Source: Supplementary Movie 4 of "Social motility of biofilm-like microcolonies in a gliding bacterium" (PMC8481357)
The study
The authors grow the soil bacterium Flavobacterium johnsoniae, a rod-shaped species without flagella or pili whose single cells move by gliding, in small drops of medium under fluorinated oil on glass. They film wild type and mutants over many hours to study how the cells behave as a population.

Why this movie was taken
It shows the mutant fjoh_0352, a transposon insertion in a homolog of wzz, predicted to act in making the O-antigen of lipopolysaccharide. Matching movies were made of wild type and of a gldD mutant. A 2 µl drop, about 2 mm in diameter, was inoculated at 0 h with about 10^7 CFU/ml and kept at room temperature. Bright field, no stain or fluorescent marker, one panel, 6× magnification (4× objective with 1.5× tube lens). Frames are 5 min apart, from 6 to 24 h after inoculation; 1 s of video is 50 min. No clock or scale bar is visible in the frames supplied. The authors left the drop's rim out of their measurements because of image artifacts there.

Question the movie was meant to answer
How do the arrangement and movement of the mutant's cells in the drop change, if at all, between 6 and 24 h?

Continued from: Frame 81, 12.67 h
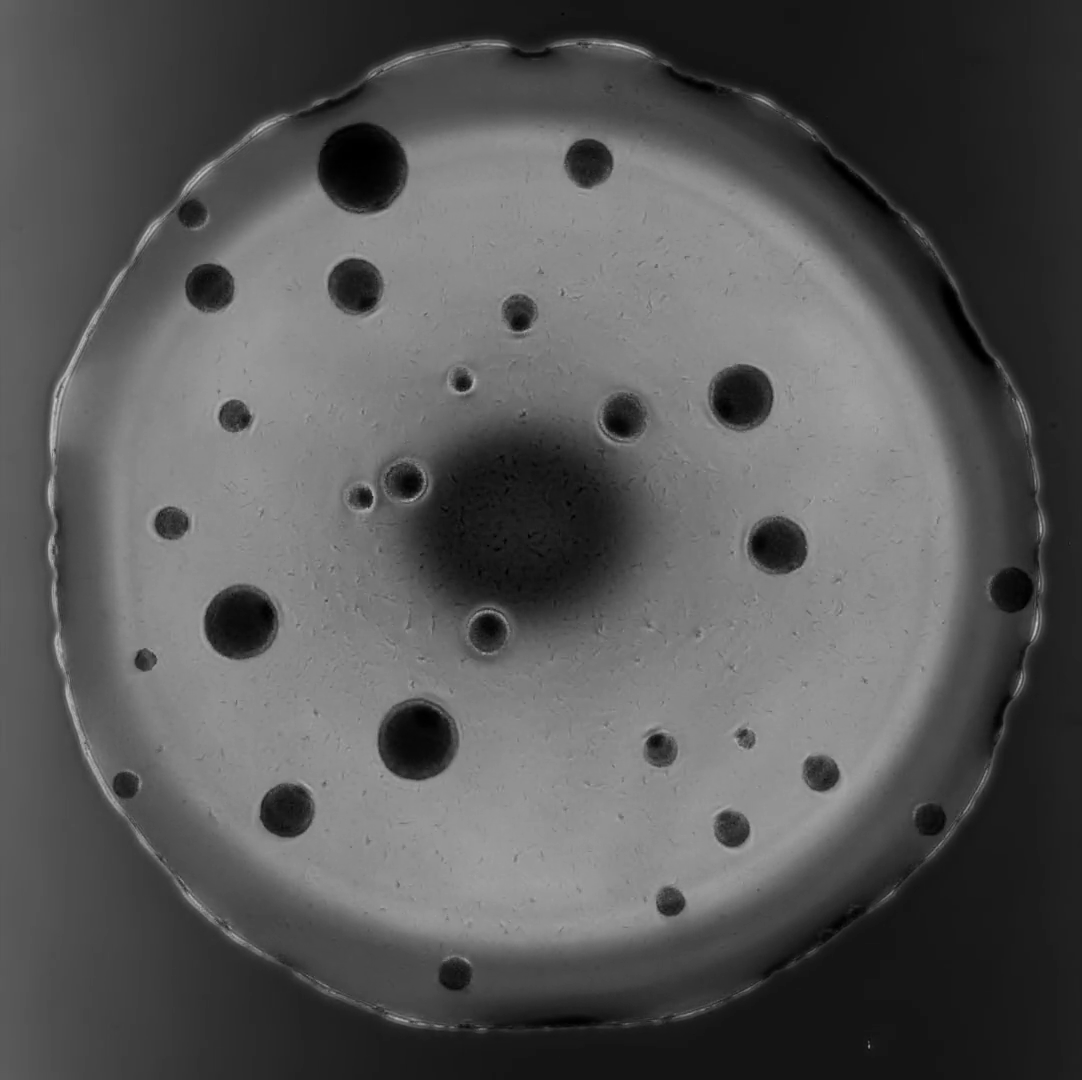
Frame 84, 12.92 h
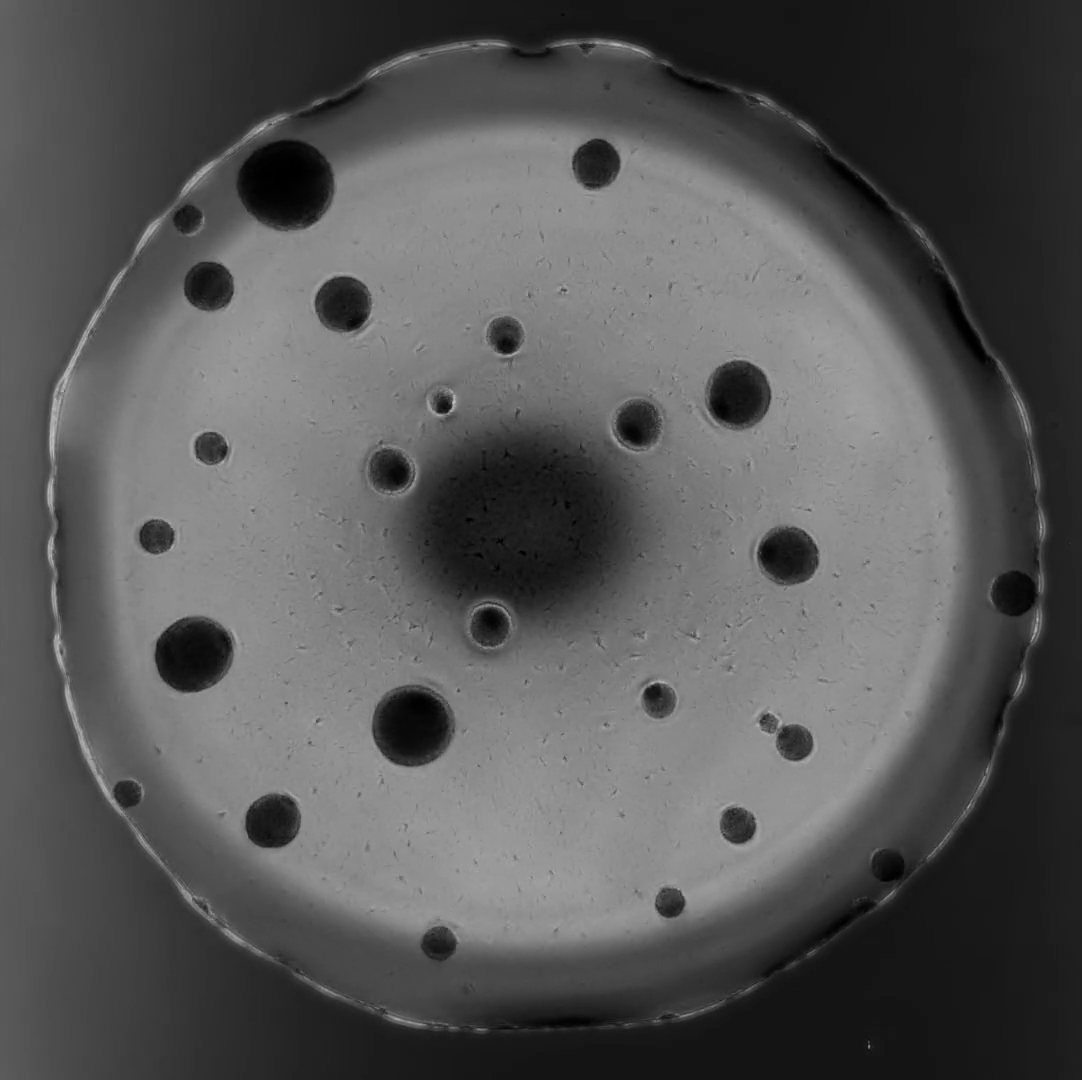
The mutant's microcolonies have returned to faster coarsening: two fusions in 15 min reduce 28 bodies to 26, and a third pair is in contact. The pair left of the drop centre, which had stayed apart until 12.67 h, is one round body by 12.75 h. Its fate supports contact, rather than mere nearness, as the limiting step. Near the left rim, a small microcolony and a much larger body close on each other, touch at 12.83 h and are a single, nearly round body by 12.92 h, so the cells still rearrange within minutes. At the lower right, two small bodies have converged from opposite sides and now touch, still distinct.

Movement remains uneven. The largest microcolony travels about 160 µm along the upper rim at roughly 10 µm/min, and others move 100–130 µm in different directions, while several barely shift. This again favours local traction, probably by gliding basal cells, over one shared current. Free rods persist, so aggregation remains incomplete.

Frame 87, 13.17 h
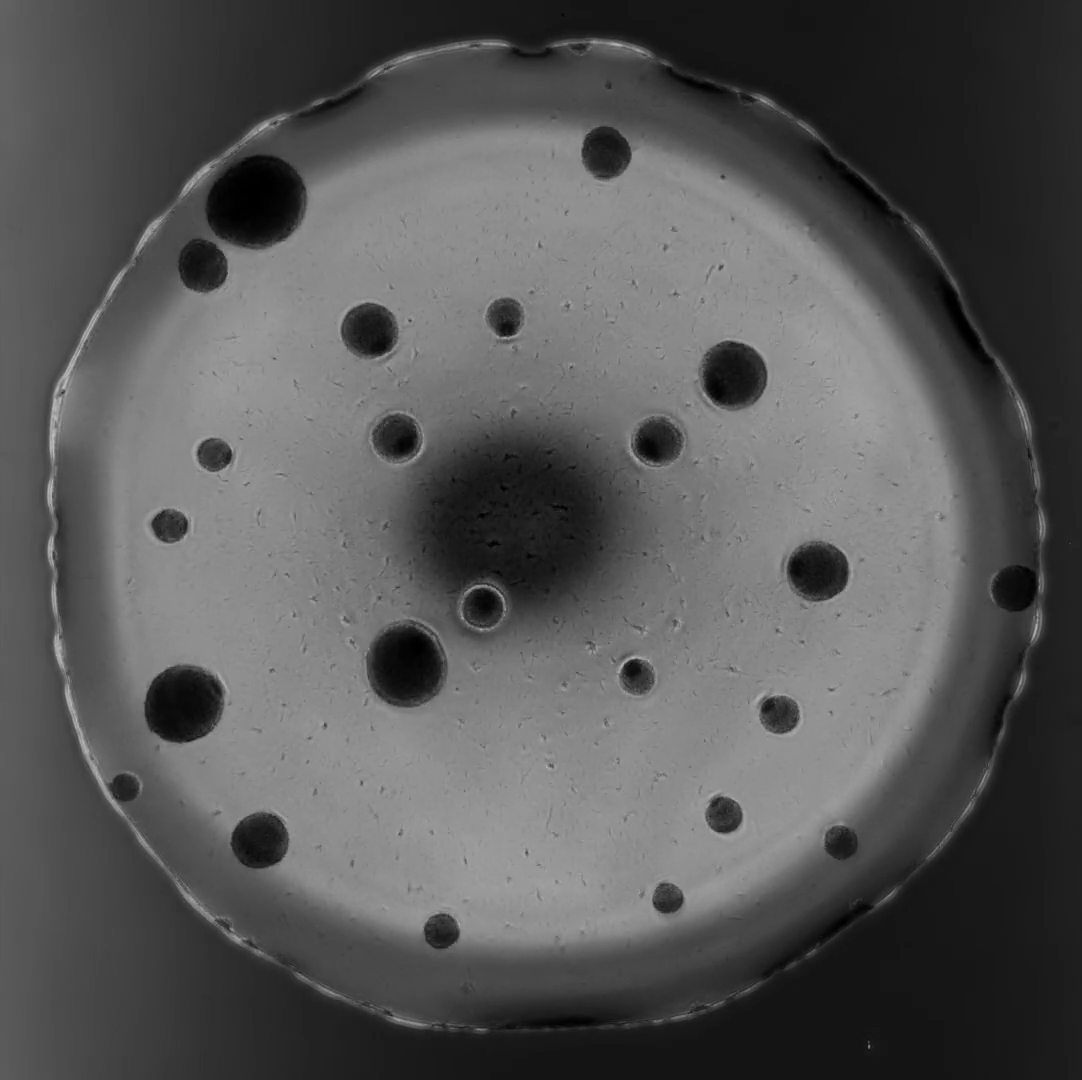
The mutant's microcolonies are in another burst of coarsening: three fusions in 15 min cut 26 bodies to 23. The touching pair at the lower right is one body by 13.00 h. A small body beside the rim reaches the largest microcolony by 13.08 h and is absorbed by 13.17 h. Left of the drop centre, a roughly 50 µm body travels about 7 µm/min toward a larger neighbour, meets it at 13.08 h and is incorporated by 13.17 h; the product, about 100 µm wide, matches their summed volume. Rapid engulfment by larger bodies again implies sticky cells that still slide past each other.

Motion remains uncoordinated. One large body below the centre moves inward about 120 µm, another on the left moves about 100 µm outward, and two small ones above it shift 15–35 µm. The inward mover is slightly elongated along its path, possibly stretched by basal gliders, though those remain unresolved. Another body nearly touches the largest. Free rods persist.

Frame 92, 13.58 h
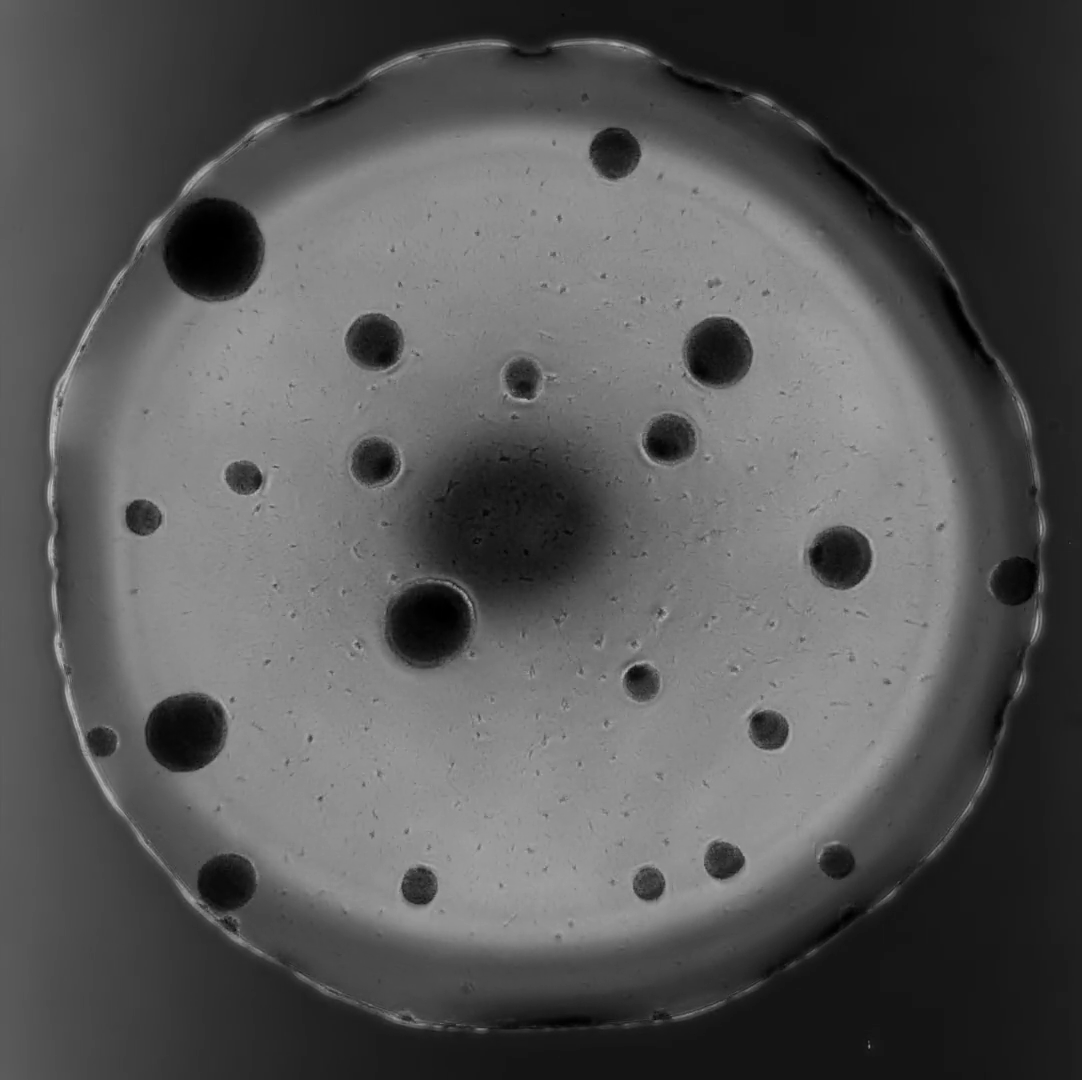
The mutant's microcolonies keep coarsening at contact: two fusions in 25 min cut 23 bodies to 21. The body beside the largest microcolony is joined to it by a neck at 13.25 h and almost wholly incorporated by 13.33 h, giving a sphere about 205 µm wide. Below the drop centre, a large body advances about 40 µm while its small neighbour hardly moves; they lie side by side at 13.33 h, form a pear at 13.42 h, an oval at 13.50 h and are nearly round at 13.58 h. Both products roughly match their summed volumes. This relaxation over 10–15 min again suggests that cells adhere yet exchange neighbours, probably by gliding past each other, although passive flow of a soft matrix could look similar.

Traction still appears local: two neighbours near the left rim diverge, one moving inward and the other outward, while a small body above the centre advances about 130 µm inward, mostly after 13.42 h. Free rods and tiny clumps persist, so capture remains incomplete.

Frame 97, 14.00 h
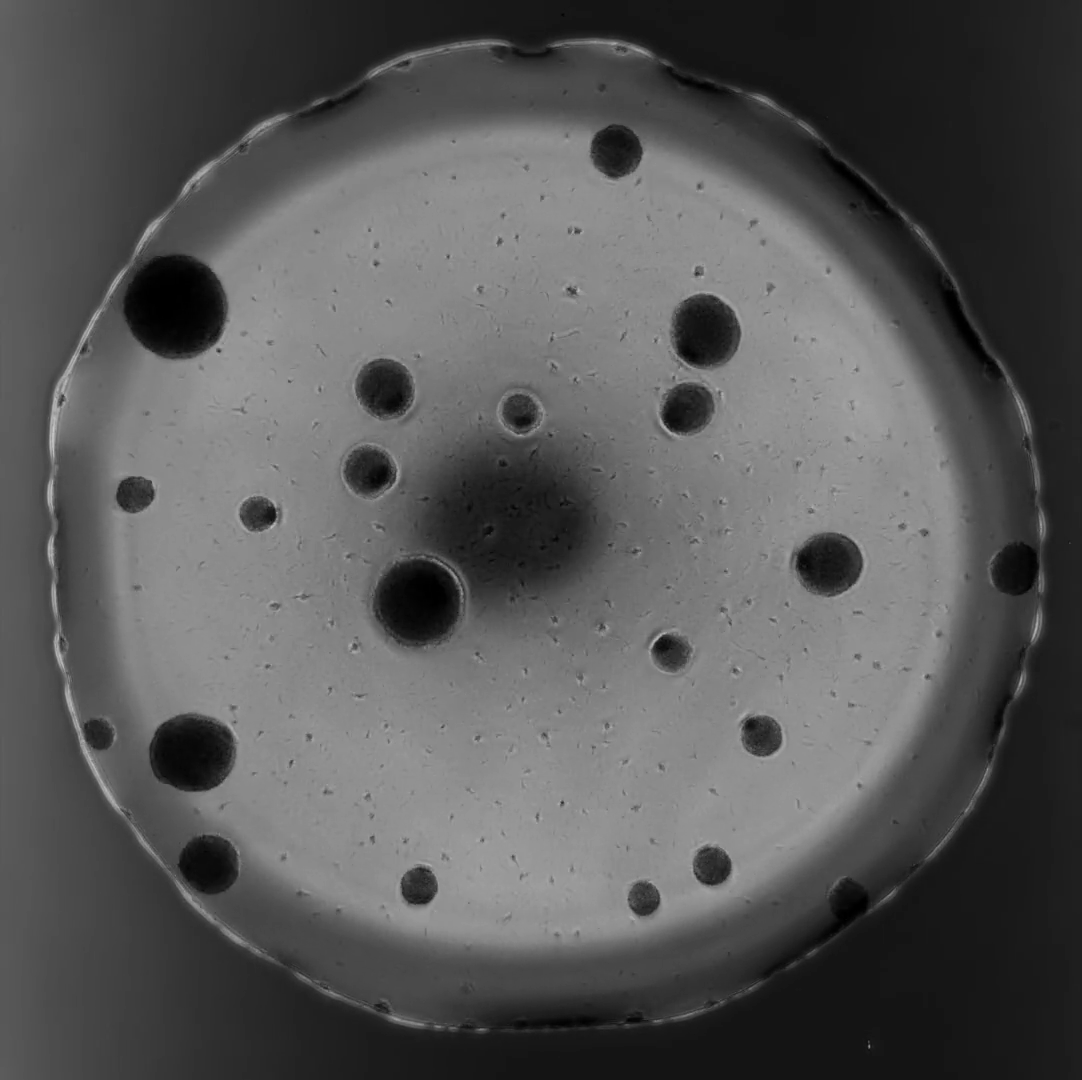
The mutant's microcolonies spend this interval travelling without fusing: all 21 persist separately for 25 min, so encounters again limit coarsening. Several neighbours have drawn closer, however. The gap left of the drop centre shrinks from about 130 to 55 µm, mainly because the outer body moves inward about 100 µm, and the upper-right pair closes from about 80 to 40 µm. Neither pair touches, so their cohesion is still untested.

Motion remains local and uneven. The largest body travels about 140 µm along the left rim; a small one at the left moves inward until about 13.75 h and then stalls, while its neighbour shifts outward and a body near the lower edge stays put. Stalling beside moving neighbours suits fluctuating pulls from basal gliders better than one steady current, though the cells responsible are unresolved.

Without fusion, several larger bodies still widen by about 3–6%, near the measurement limit, probably by division or capture. Free rods and tiny clumps remain available to feed them.

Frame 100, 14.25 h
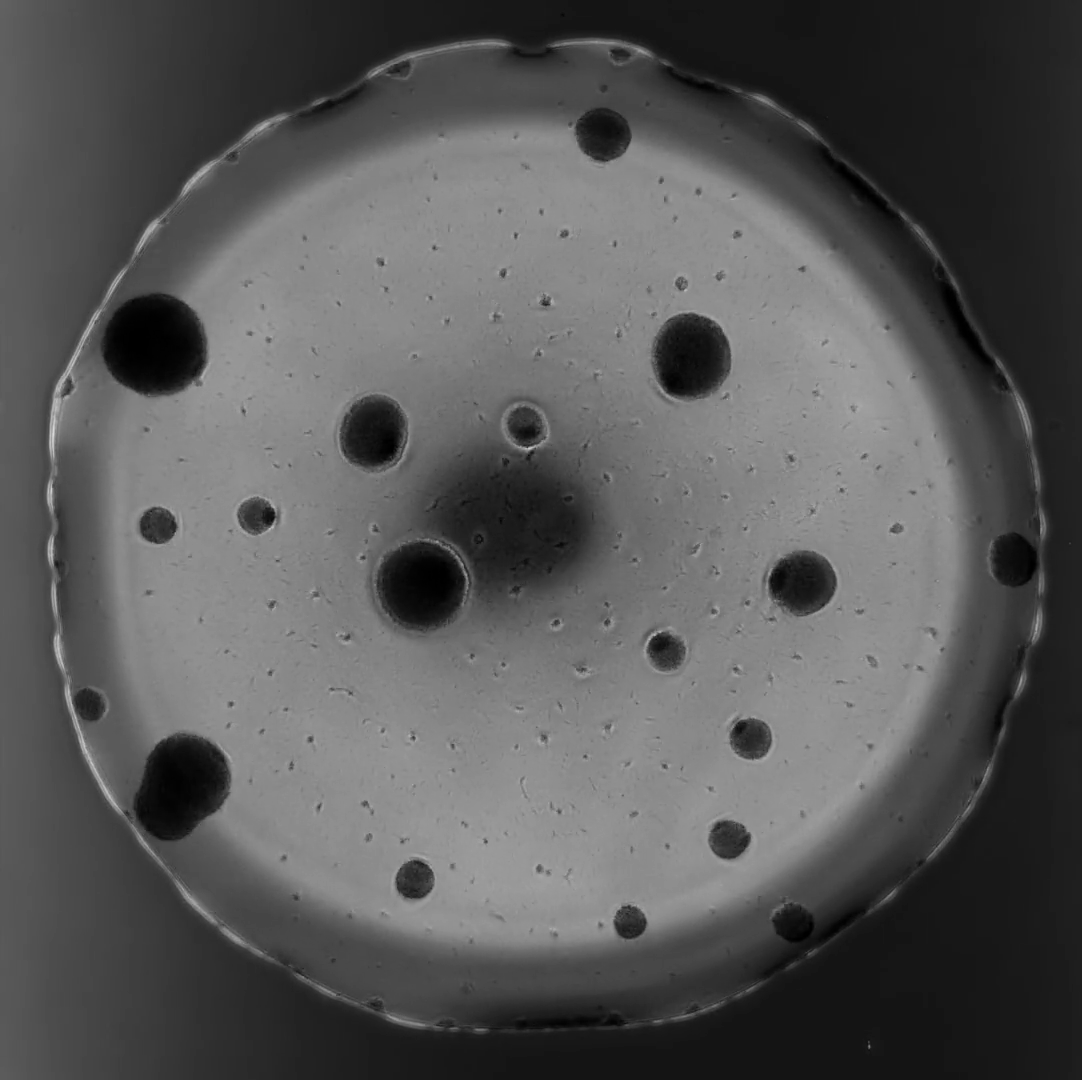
The mutant's microcolonies turn recent approaches into a burst of fusion: three mergers in 15 min cut 21 bodies to 18, the third still incomplete. The pairs left of the centre and at the upper right both touch at 14.08 h and are ovals by 14.25 h, roughly conserving volume. A body of about 120 µm moves along the lower-left rim to its 170 µm neighbour, touches it at 14.17 h and is broadly joined by 14.25 h. The cells thus still bind on contact and exchange neighbours within minutes, even in larger bodies.

Closing a gap does not guarantee contact. A small microcolony on the left advances toward a nearby one until 14.17 h, then the two separate by about 30 µm; at the lower right, two neighbours diverge by about 100 µm. This favours independently fluctuating traction, probably from basal gliders, over mutual attraction, though local currents remain possible. Free rods and tiny clumps persist.

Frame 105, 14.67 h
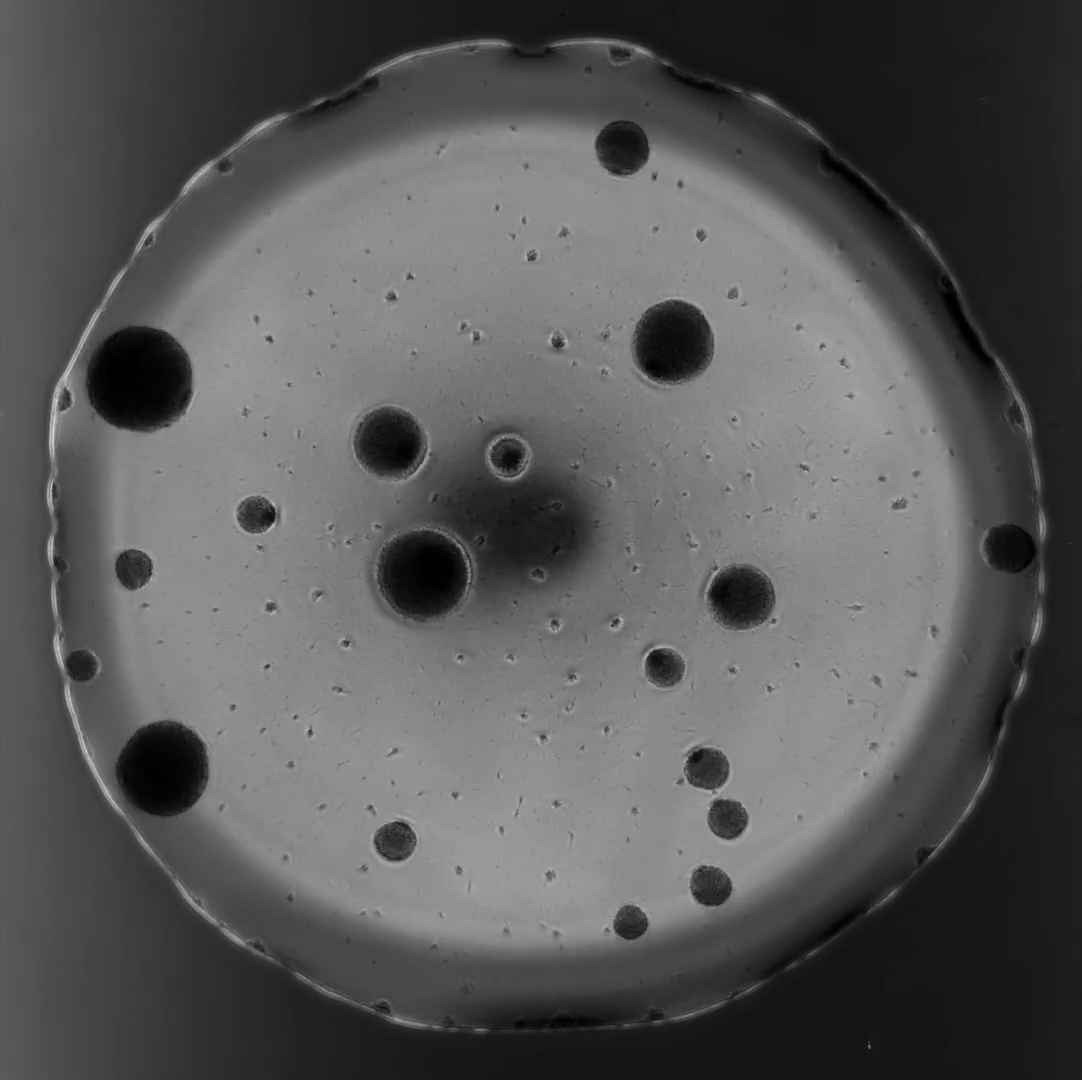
The mutant's microcolonies finish relaxing from the last burst of fusion but start no new one, and all 18 persist for 25 min. The lower-left merger is nearly round by 14.42 h and ends as a sphere about 185 µm wide, close to its partners' summed volume. The two recent ovals also become round, so cells in these larger bodies still exchange neighbours without scattering.

Encounters again limit coarsening. At the lower right, one body travels about 180 µm inward at roughly 7 µm/min and another about 105 µm, while a neighbour stays put. Two of this group close from about 125 to 30 µm apart without touching. Several right-hand bodies share an inward bias, so a local current could contribute, but one small microcolony on the left advances, partly backtracks, then advances again beside a stationary neighbour. That reversal better fits fluctuating pulls, probably from basal gliders.

Tiny clumps remain scattered across the floor, and fine threads look sparser, perhaps because rods are joining clumps, though focus could explain it.

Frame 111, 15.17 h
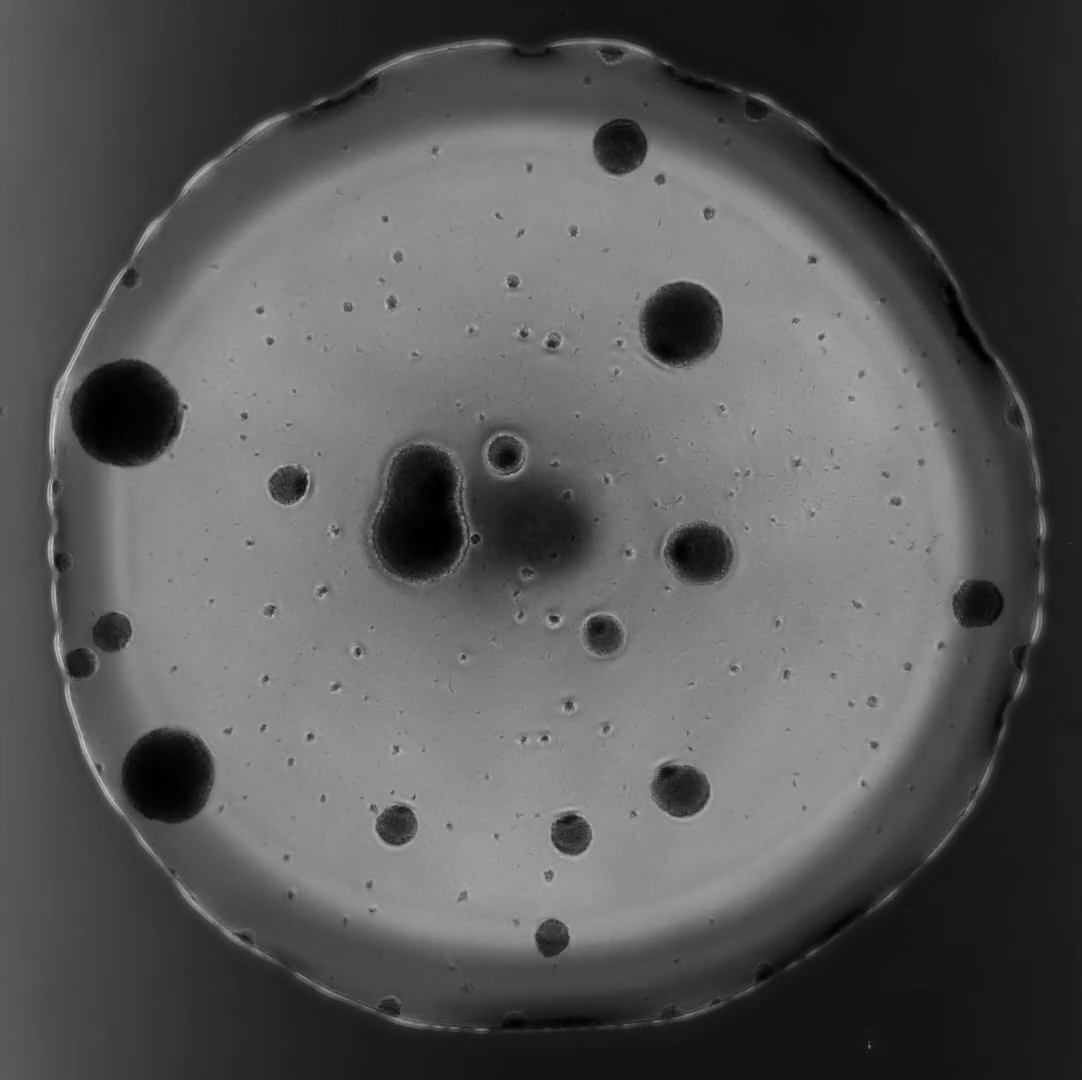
The mutant's microcolonies resume fusing: two mergers cut 18 bodies to 16, the second still incomplete. The lower-right pair that had stopped about 30 µm apart is one slightly oval body by 14.75 h and round by 14.83 h, roughly conserving volume. Left of the drop centre, two much larger bodies, about 145 and 190 µm wide, close a gap of some 110 µm, touch at 15.08 h and share a broad neck by 15.17 h. Even large bodies thus stay adhesive and fluid, as their cells pour into the junction within minutes.

One lower-right microcolony travels about 300 µm in 30 min, and its right-hand neighbours shift 120–160 µm with a common bias that still permits a local current. On the left, however, one body moves inward while others head outward or along the rim, which favours local traction.

Free threads have thinned further and many tiny clumps look rounder, so loose cells are probably condensing into a second generation of microcolonies.

